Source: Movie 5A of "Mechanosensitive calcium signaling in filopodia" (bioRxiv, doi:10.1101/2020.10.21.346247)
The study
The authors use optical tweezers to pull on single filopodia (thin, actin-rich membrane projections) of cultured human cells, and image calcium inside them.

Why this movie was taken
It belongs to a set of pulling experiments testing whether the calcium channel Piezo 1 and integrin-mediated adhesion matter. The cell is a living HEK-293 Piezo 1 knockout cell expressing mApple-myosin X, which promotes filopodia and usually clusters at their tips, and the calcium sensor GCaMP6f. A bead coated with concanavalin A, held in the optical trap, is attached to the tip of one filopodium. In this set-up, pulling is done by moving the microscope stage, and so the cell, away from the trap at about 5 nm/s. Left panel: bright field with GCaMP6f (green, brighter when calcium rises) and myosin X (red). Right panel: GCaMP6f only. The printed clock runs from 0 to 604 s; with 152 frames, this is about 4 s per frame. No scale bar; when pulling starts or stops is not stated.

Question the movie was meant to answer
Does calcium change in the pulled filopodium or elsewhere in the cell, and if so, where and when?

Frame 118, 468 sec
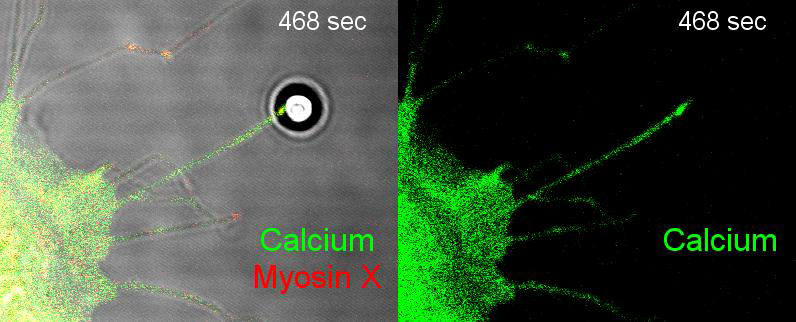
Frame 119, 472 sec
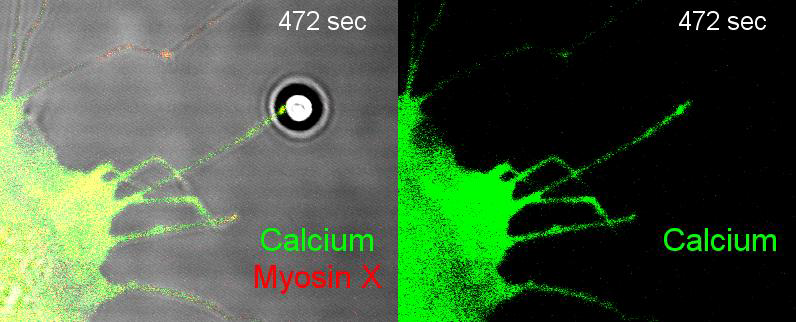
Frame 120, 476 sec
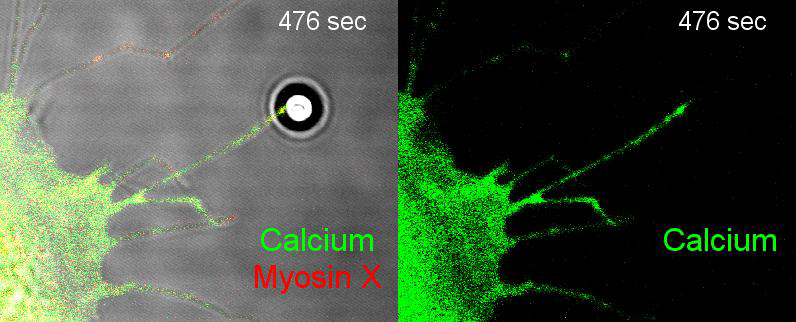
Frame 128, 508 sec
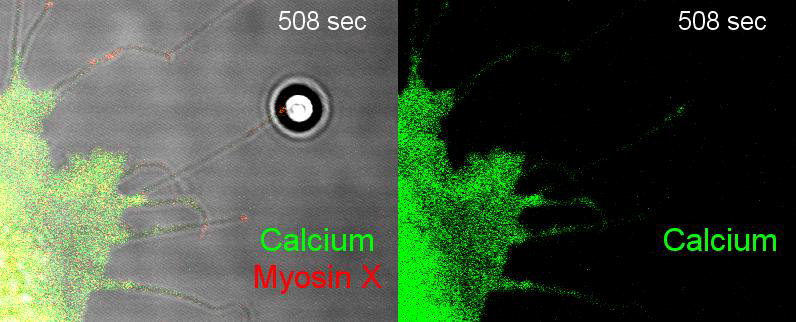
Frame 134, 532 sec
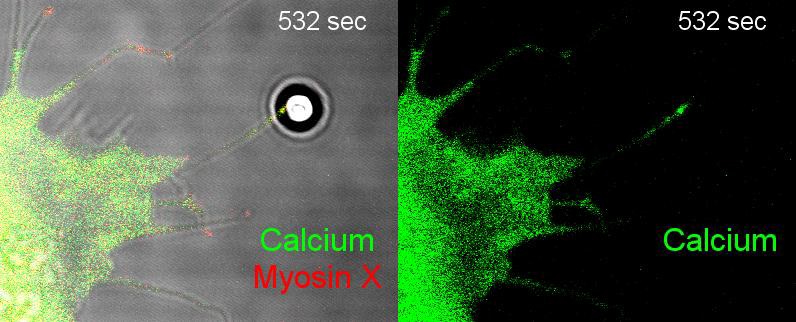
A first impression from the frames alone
The shared stem of two filopodia keeps signalling after the lobe has recovered. Seen: at 476-480 s a wedge-shaped node at the divergence of the two filopodia, and the middle filopodium to its bend, remain intensely bright although the lobe has dimmed. The node is bright again at 500 s and weaker at 508 s, when the held shaft is dark. Notes: node, held shaft and middle filopodium dip together near 492 s. Inference: the pulled filopodium may pass calcium to a sister through a shared root while the lobe is largely spared, because the narrow neck and the lobe's large volume and clearance isolate it. The node would then be a small signalling compartment. Some brightness may be trapped cytoplasm, since GCaMP6f has no volume reference.

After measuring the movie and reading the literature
Filopodium root and sister light before cell edge
In one event in one cell, two thin projections sharing a root lit up with calcium in the order first projection, root, second projection, then cell edge, and the root and second projection stayed bright after the edge had dimmed; what couples them is untested.

What this rests on: one ignition in one cell. No volume dye, voltage reporter, uncaging or channel block exists for it, so the cause is untested.

Two filopodia leave the lobe through one short wedge-shaped root. The first reader saw the root and the second filopodium stay bright after the lobe flash at 472 s, and that is confirmed. At 476-484 s the root reads 181-226 against 30 before and the second filopodium 64-101 against 11, while the lobe is back to 135-153 against 126. A lower filopodium on the same lobe dims with the lobe.

Movie 5B shows the same event every 0.5 s. The held filopodium lights at 467.0 s, the root weakly at 467.5 s and steeply at 468.5 s, the sister at 468.5 s, the adjacent lobe at 469.5 s and the other filopodia at 469.5-470 s. The sister therefore lights through the root and not after the lobe, in 1 of 1 ignition from rest. The lobe's top edge shows a slight early rise at 468.5 s.

Whether the held filopodium simply passes calcium across is open. Between 486.5 and 488.0 s the root falls from 206 to 68, the sister from 72 to 14 and the near held shaft from 32 to 13, while the held tip stays near 60. That favours a source at the root. But the held mid-shaft weakens too, the root's re-ignition at 493 s barely reaches the sister, and at 508 s the held tip goes dark while the root stays bright. I put a root source at about 0.5 and passive transfer at about 0.3.

Isolation from the lobe is partial: the adjacent lobe rises 121 to 159 in the second burst. The root's floor rises two- to three-fold by 488-492 s, probably volume in part, and red is not a clean reference. The late glow at 508-516 s should not be read as calcium.

The sequence was not found again: 0 of 4 earlier bursts inspected recruited a neighbour, and 0 of 4 other movies show it. Movie 6, under thapsigargin, has a related hot base with lit side branches (215 against 91 in the cell at 309 s), but that base is growing.

The paper reports spread to the cortex and plots a band near the base in Fig. 2C without discussing it. Fig. 2C and the bead track suggest the trap was already off. Seven searches found no closer account; that is a limited check.

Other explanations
1) Passive transfer: calcium from the held filopodium flows through the root into the sister (about 0.3). For: held leads by 1-1.5 s; diffusion over about 7.5 um would take about that long (inference, scale from the Fig. 2 bar); the mid-shaft fades as the node goes dark. Against: the node, a larger volume, becomes far brighter than the shaft, and collapses while the tip is near 60.
2) Slow clearance of calcium left by the lobe flash (about 0.05). Against: node and middle rise before the lobe, rise again at 482-486 s, then clear in about 1.5 s.
3) Volume, motion or focus as main cause (about 0.05); as contributor to the raised node floor, likely. For: floor up about 2.5-3 fold; red stays up (about 8 to 26-29), though red is contaminated by green. Against: 3-fold changes both ways within 1.5 s.
4) A shared membrane-voltage event with separate entry in each arm (about 0.1). Zero-lag node-middle coupling (0.81) is compatible; not testable here.

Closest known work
Nearest, opened: the source preprint 10.1101/2020.10.21.346247 (no PMC id used). Same cell and event, with spread from filopodium to cortex; left as new is only the order root, then sister, then cortex, and the joint persistence of root and sister. PMC3907062 (opened at passages): growth-cone filopodia make their own calcium entries, mostly starting at the tip; no shared-root transfer in the passages read. PMC5146291 (opened at passages): L-type channel calcium entry at MYO10 filopodia tips and calpain-1; no spread between filopodia in the passages read. PMC8806189 (abstract only): compartmentalised transients in Muller glia processes. PMC6689027 (abstract only): pulled myosin-X filopodia; no calcium in the abstract.

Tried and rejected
Slow clearance of the lobe flash: rejected by onset order and the 1.5 s shut-off. Volume alone: rejected for fast changes, kept for the raised node floor. Repeated or spliced frames: no sign in frame differences. Red as a volume reference: unusable, it rises with green. Lagged correlation to give a direction after 476 s: inconclusive; held and node peak at zero lag. Repeat in other movies: not found for the shared-root sequence. Active pulling at 472 s: disfavoured.

